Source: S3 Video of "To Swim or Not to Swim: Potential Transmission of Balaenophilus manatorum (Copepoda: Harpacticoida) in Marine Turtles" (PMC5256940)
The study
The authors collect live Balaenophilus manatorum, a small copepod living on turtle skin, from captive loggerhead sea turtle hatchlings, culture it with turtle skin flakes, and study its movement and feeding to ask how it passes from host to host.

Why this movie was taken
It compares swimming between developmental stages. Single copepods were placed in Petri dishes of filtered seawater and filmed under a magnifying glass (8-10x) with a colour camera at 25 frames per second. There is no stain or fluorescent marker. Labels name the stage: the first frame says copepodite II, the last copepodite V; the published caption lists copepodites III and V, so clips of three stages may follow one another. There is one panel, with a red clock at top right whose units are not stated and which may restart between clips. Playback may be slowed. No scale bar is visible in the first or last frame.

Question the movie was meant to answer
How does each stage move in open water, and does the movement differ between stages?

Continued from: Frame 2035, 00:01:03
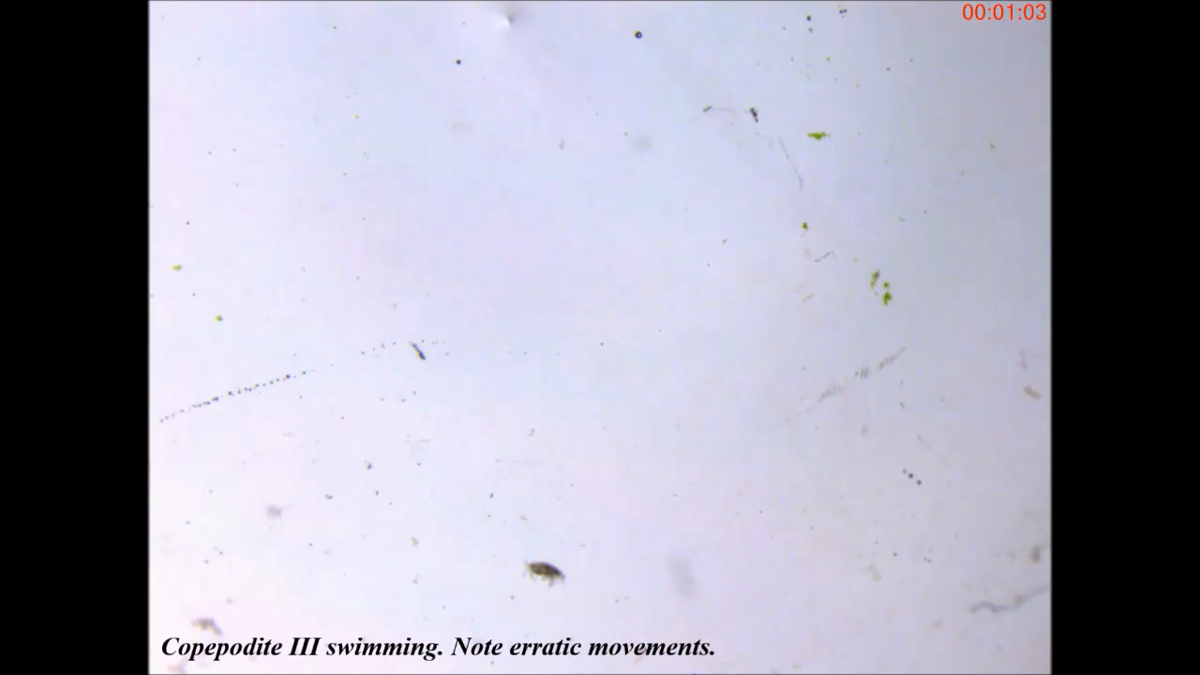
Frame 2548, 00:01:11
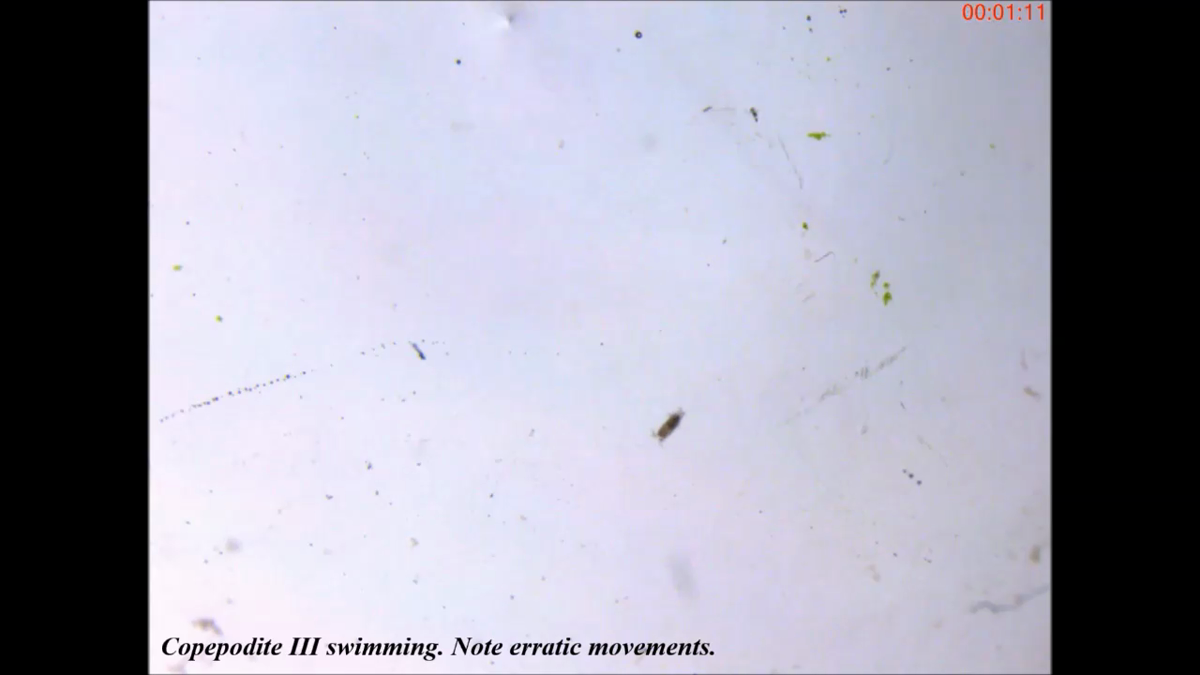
The copepodite III starts from rest, accelerates and loops before stopping. The matching positions show that this is the expected replay of the earlier bout. It holds still at 1:03 to 1:04 with its limbs extended below the belly, and by 1:05 it has crept headward by about half a body length. It covers about three body lengths from 1:07 through 1:08, then at 1:09 swings round in a tight full loop, about one and a half body lengths across, that crosses its own track. At 1:10 it dashes on, then doubles back. It travels about fifteen body lengths but ends little more than four from its start.

Nearly every turn in this bout bends the same way, to the right, unlike the left-then-right swing of the first bout and the alternating lobes of stage II. Uneven leg thrust or sustained trunk flexion could bias the turning, but neither is resolved. Its body is nearly straight for part of 1:07, so the arch there was probably a brief stroke phase. Its foreshortened look at 1:08 suggests pitching or rolling out of the plane. By 1:11 it has almost stopped.

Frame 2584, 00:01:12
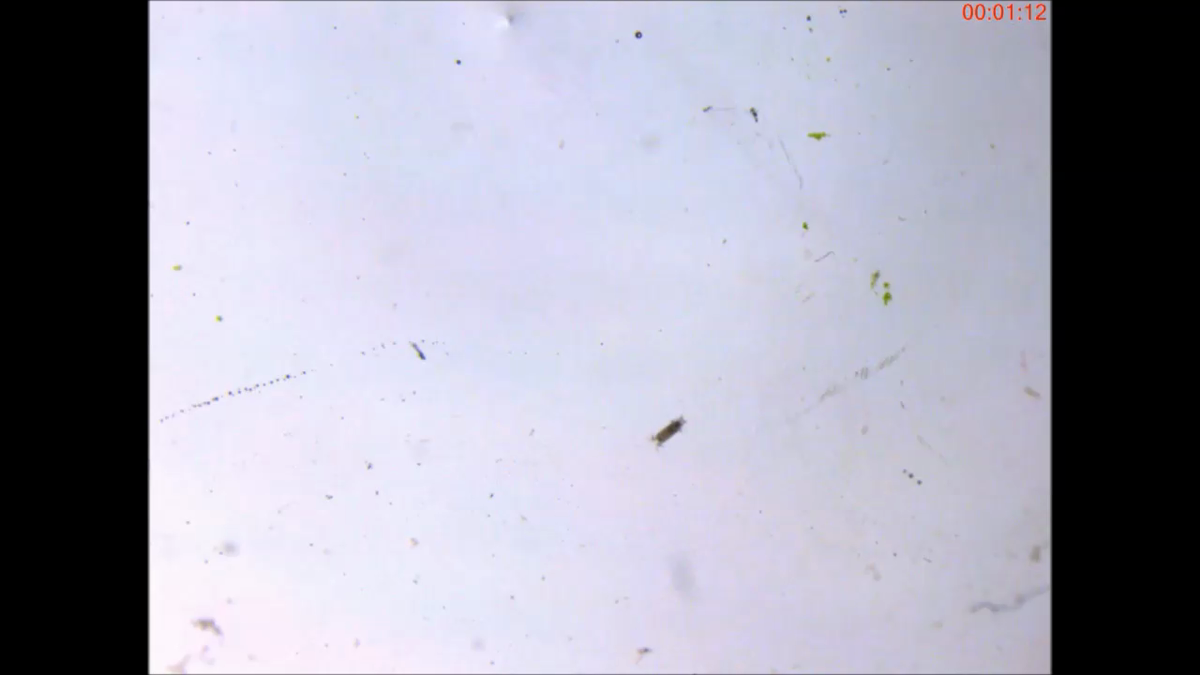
The copepodite III has stopped travelling, so its bout ends in another pause. Against stationary specks it shifts by less than a quarter of a body length and swings its axis by about ten degrees, mostly at the start, then holds nearly the same place and heading as it comes to rest.

The trunk stays fairly straight, with short appendages spread at both ends and no clear bending. Body and floor specks are both reasonably sharp, so the animal has probably settled on or near the bottom, since copepods are generally denser than seawater and sink when their legs stop beating. Small leg movements could still go unseen at this magnification. Rest, acceleration, turning and rest again suggest that the "erratic" movement is intermittent, with strokes delivered in bursts. Fatigue, contact with the dish floor, or the lack of a host cue could each explain the stop.

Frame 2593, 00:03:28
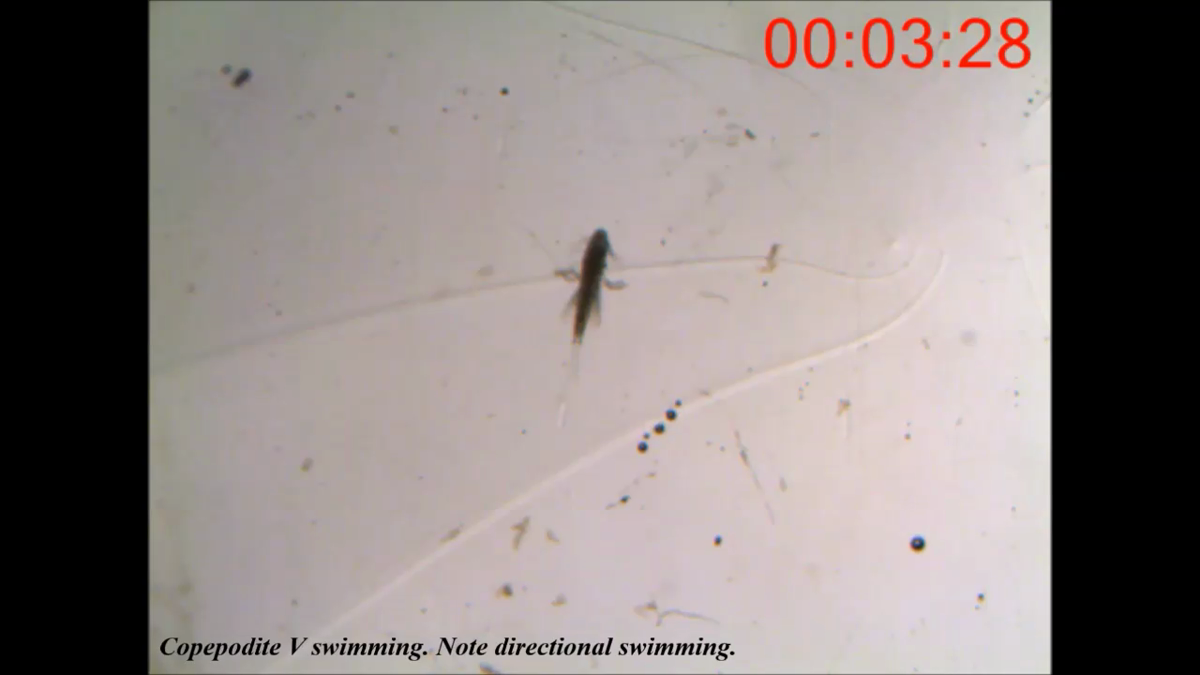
The subject is now a copepodite V, a different animal in a new clip, so nothing here continues the stage III pause. Its trunk is straight and its limbs are spread to both sides, without the strong arching often seen in stage II. One limb pair reaches sideways at mid-body, while fringed limbs or setae lie swept back beside the tail. The different limb positions fit legs at separate phases of a stroke, although a still, spread posture would look similar. A pale thread in line with the tail is probably its long tail setae, which could help keep it on course.

In copepods generally, stage III already has four swimming leg pairs. Later moults mainly add limb segments, setae and trunk segments, so any gain at stage V may come from larger paddles and a longer body rather than more swimming legs. Nearly matched left and right limbs could favour straight travel, but the label's "directional swimming" cannot be tested from one position.

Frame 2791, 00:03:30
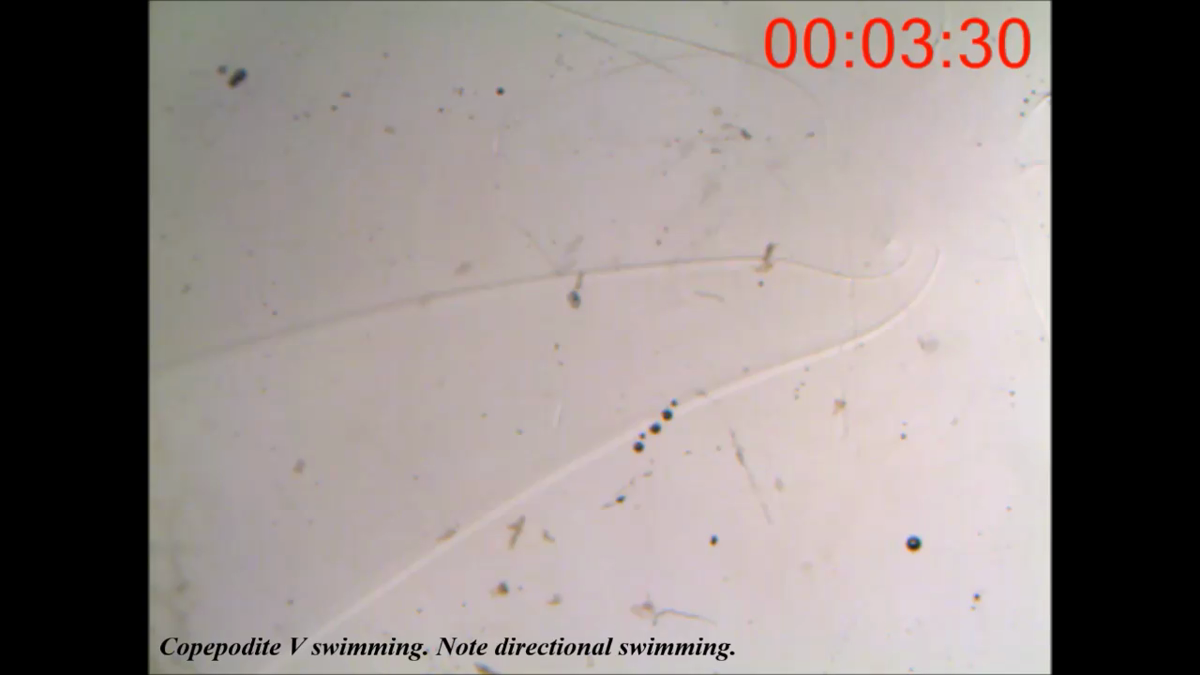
The copepodite V launches from rest into a fast burst that carries it out of view, and a slower replay shows the route. It first goes headward by nearly a body length, then wheels round and sweeps back past its starting place, several body lengths the opposite way, smeared by its own speed. It curves aside and leaves the view, dips briefly back in with its trunk arched, and goes again. The visible path before the first exit is about six and a half body lengths in about half a clock unit, with peaks near twenty body lengths per unit. That is well above either younger stage and consistent with larger paddles, although leg strokes are unresolved. The take-off contains a U-turn, so it is not simple straight travel, but the run that follows covers ground without the stage II lobes.

Its body blurs while floor specks stay sharp, so it has probably risen off the bottom as well as moving fast. Trunk flexion may again redirect leg thrust, as proposed for younger stages.

The far end of the pale thread behind the tail stays in place and is a dish mark, although the part next to the body leaves with the animal and is real setae. The mid-body projections leave too, supporting their identity as limbs.

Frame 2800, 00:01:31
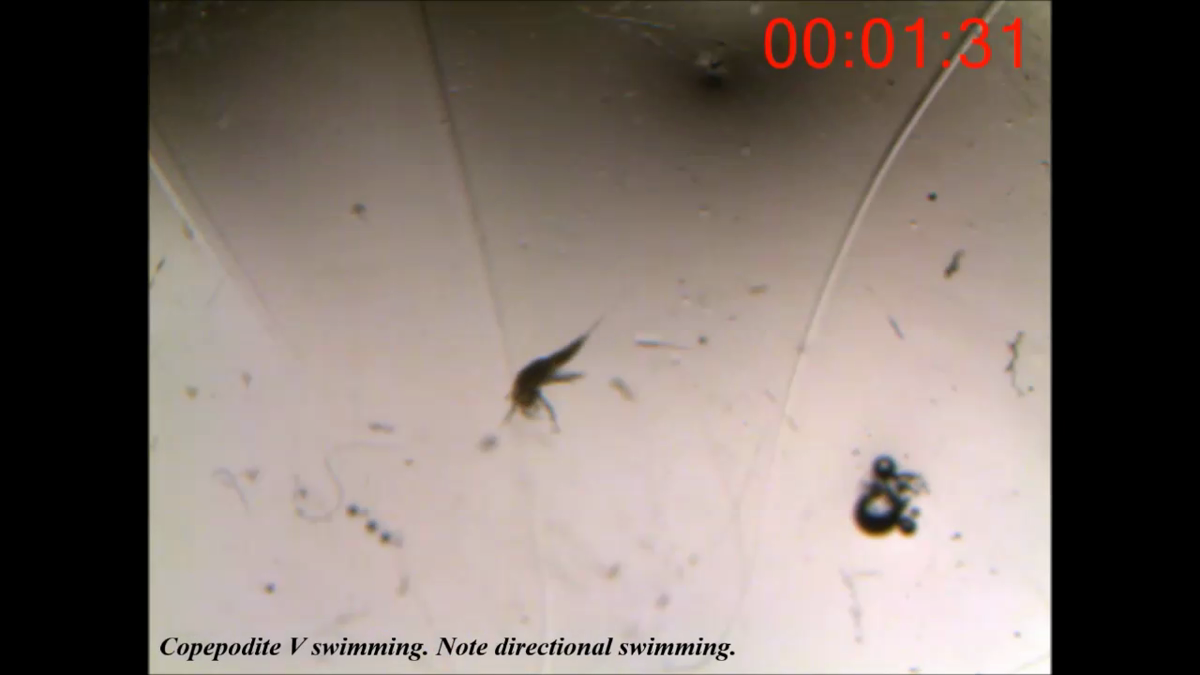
The copepodite V is now filmed in a different dish area with the clock set back, so this is a new bout, possibly by another individual, and not the return of the animal that left view. Seen side-on or obliquely, it tapers to a fairly straight tail, and its limbs project from one flank, presumably the belly. One group is swept back toward the tail while others near the head reach away from the body.

That separation fits swimming legs late in a backward stroke, with the front appendages held apart from it. The forward ones could be antennules or the clawed first legs used on turtle skin. A resting animal with limbs relaxed could look the same, and its sharp outline gives no hint of fast motion. The fine point continuing from the tail is probably the base of the long paired tail setae, which in adults are nearly as long as the body [PMC10383839]. With one position, neither speed nor "directional swimming" can be tested in this bout.

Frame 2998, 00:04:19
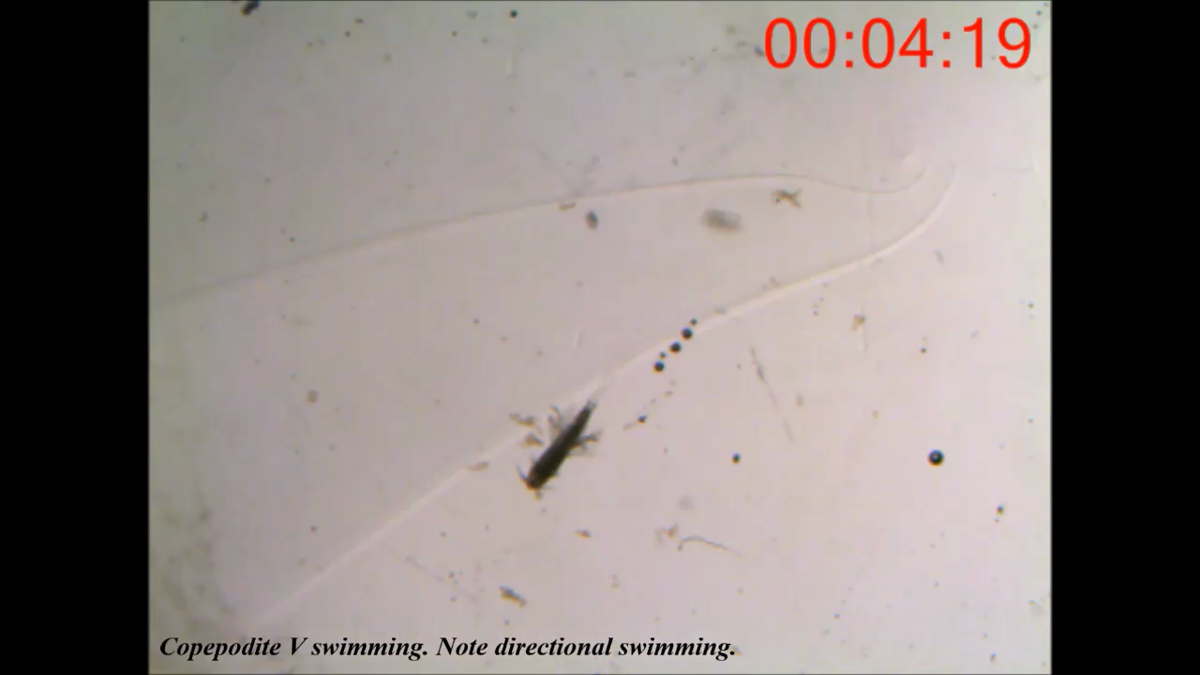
The copepodite V launches from rest, turns sharply and shoots out of view within about half a clock unit; the departure is then shown twice more, each time slower. Beforehand it holds the same outline against still specks, so the swept-back limbs were probably a resting or poised posture. Its trunk then straightens and its limbs blur close to the body as it moves about a third of a body length headward. Next the animal becomes a pale, tapered smear: it wheels through more than 120 degrees in a tight arc, then runs off on a nearly straight course for about four body lengths, bending only some 30 degrees before it leaves.

Within one exposure it smears over more than one and a half body lengths beyond its own length, which means roughly thirty body lengths per clock unit, several times the fastest dashes of stages II and III. This run after the turn is the first clear sign of the label's "directional swimming". The start fits legs beating backward along a straightened trunk, but single strokes are lost in the blur.

The whole view shifts by less than a tenth of a body length around the launch, so a small jolt to the dish could have triggered an escape; it could also be chance.

Another clip now shows a stage V animal straight and seen from above or below, with limbs spread to both sides. It may be resting before a new bout.

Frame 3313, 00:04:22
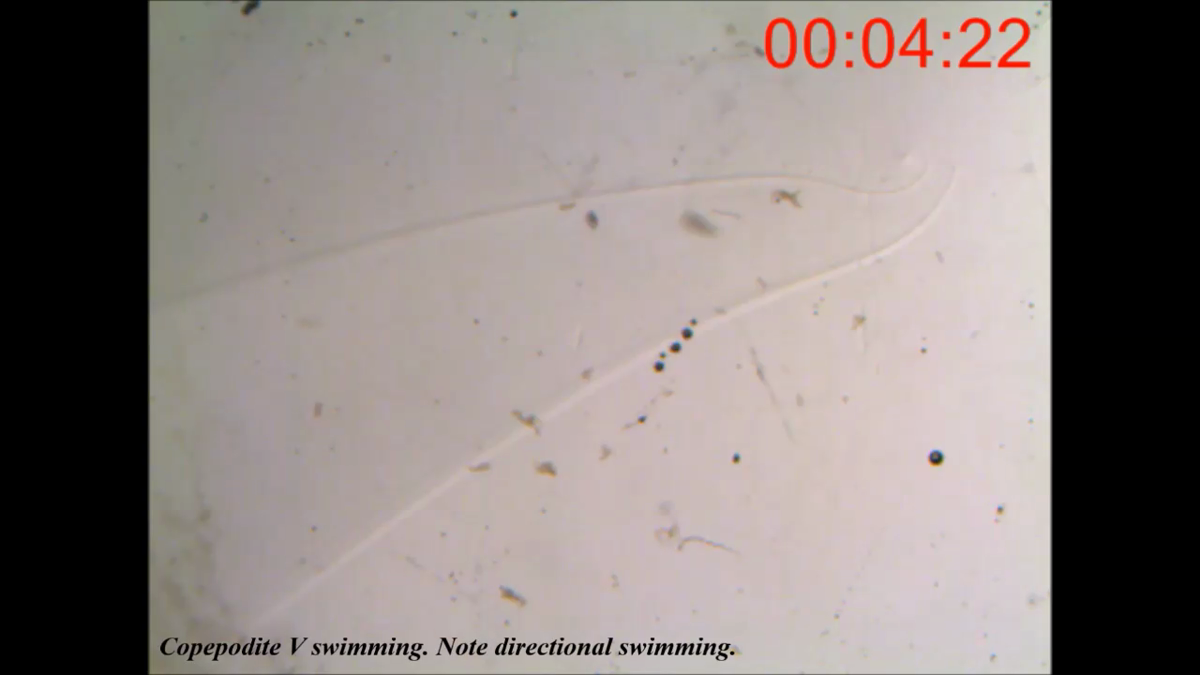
The copepodite V ends its rest, launches and leaves the view, and two slower replays show it looping tightly before it runs. Its spread limbs first draw in and blur along one flank near the tail while the body barely advances, so the legs are probably starting to beat as the trunk rolls slightly. The animal then moves headward while its axis swings through roughly 75 degrees, trunk arched with the belly on the inside of the turn. Next it is a compact, blurred shape back near where its tail had rested, lying across its original heading, while floor specks stay sharp. It has probably lifted off and pitched over.

From there it darts about two body lengths sideways as a long, pale smear, checks, swings round again and streaks out of view. The visible path is about five body lengths or more, with peaks near fifteen per clock unit. The run is fast, but it still turns more than once, so this bout is less direct than the one at 1:31.

Loose flecks beneath and beside it end up displaced, as a limb-driven wake or direct kicks would do. The dish stays still throughout and nothing is seen to touch the animal, so the launch could be spontaneous.

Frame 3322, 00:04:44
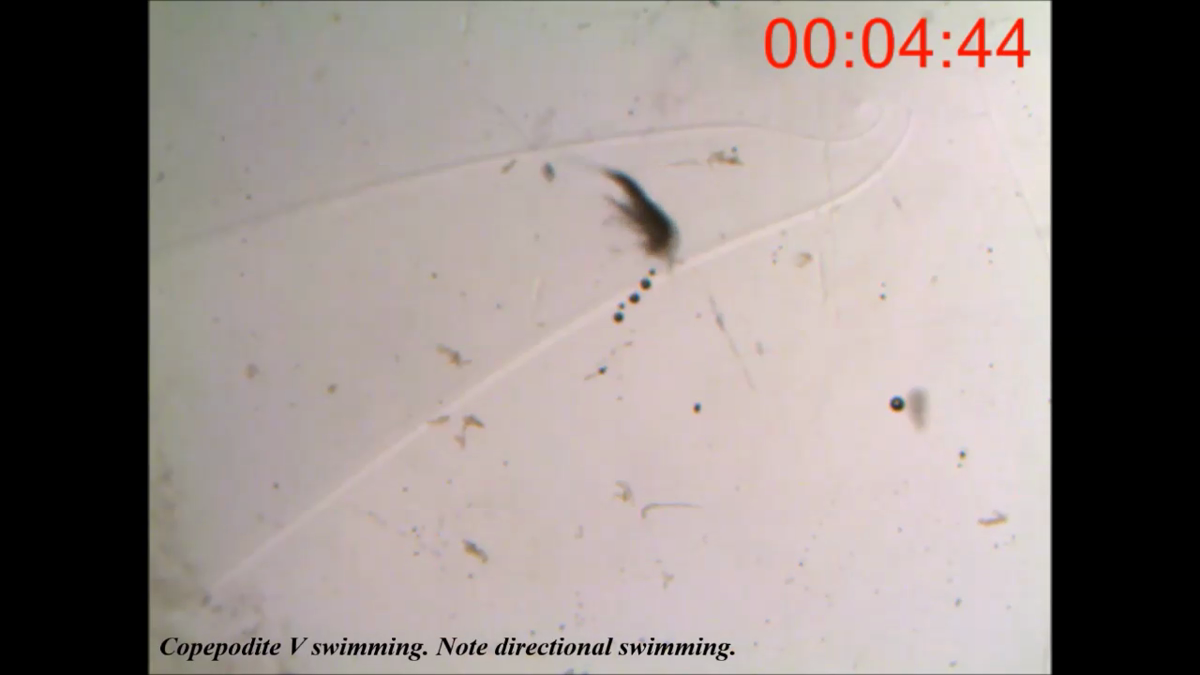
A copepodite V, probably the one that left, is back in view after 22 clock units, but how it returned is unseen; it may have swum back or the dish may have been moved to find it. It lies side-on or obliquely, with its trunk gently arched and tapering to the tail, and fringed limbs swept back along the hollow, presumably ventral, flank.

That posture fits the end of a backward power stroke. A similar outline at 1:31 proved to be rest or poise, however, so it cannot show swimming by itself. The animal is slightly softer than the bubbles beside it, which could mean it is moving or just off the floor.

Some loose flecks have shifted relative to fixed scratches. Limb-driven wake, stirring or handling could all have moved them, since the whole dish has also shifted by about half a body length. With only one new position, this bout cannot yet be judged.

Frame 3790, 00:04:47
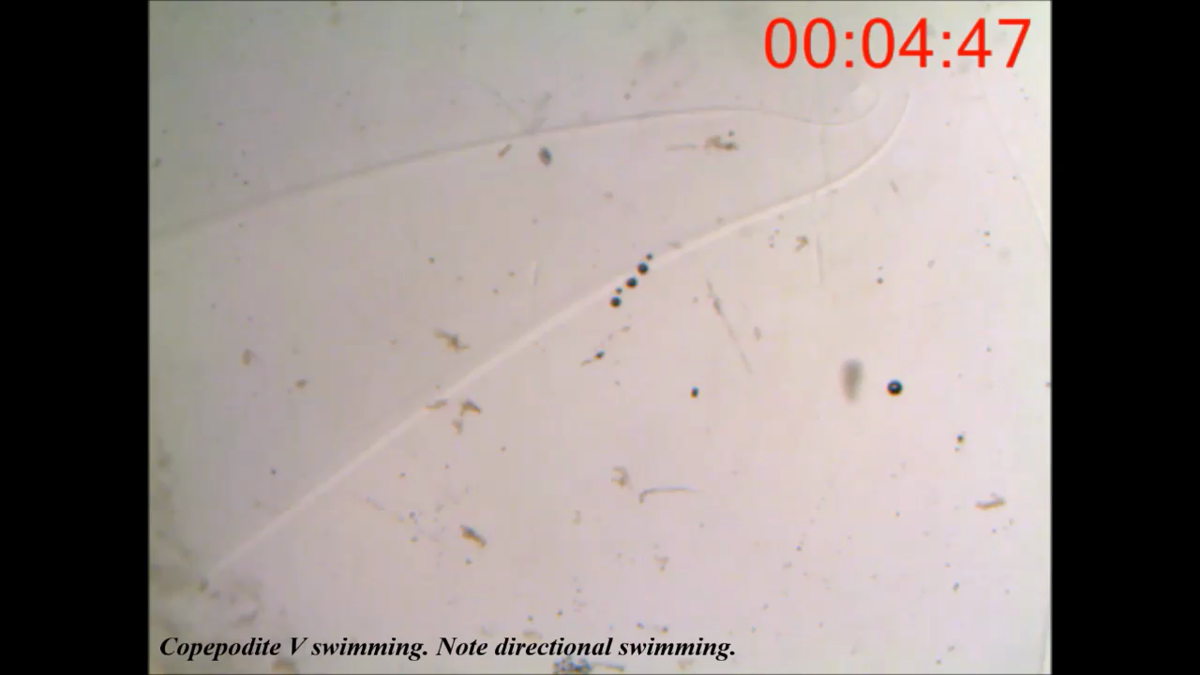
The copepodite V settles briefly, then launches, loops close to its starting place and streaks out of view; two slower replays follow. Between 4:44 and 4:45 it barely moves but comes into focus, so it was probably just finishing a stroke near the floor. Its hind limbs lie swept back while the forward appendages stand apart, a poised posture like that at 1:31.

The trunk then straightens somewhat and the limbs blur along the belly, probably as the legs begin beating, with almost no advance. It hooks strongly, and by 4:46 it has swapped ends: the tail setae now trail where its head had been. It goes on turning the same way until it lies across its first heading, belly limbs fanned on the hollow side, then whips round and leaves as a pale smear about two body lengths long. Alternating trunk flexion and extension therefore accompany a nearly complete loop within a body length of the start, followed by a fast dash. As at 1:31, manoeuvre comes first and the run second, though only the beginning of the run is inside the view.

An unfocused particle reveals slow water drift, too slow to explain the departure. Nothing is seen to touch the animal, so a spontaneous launch is plausible.

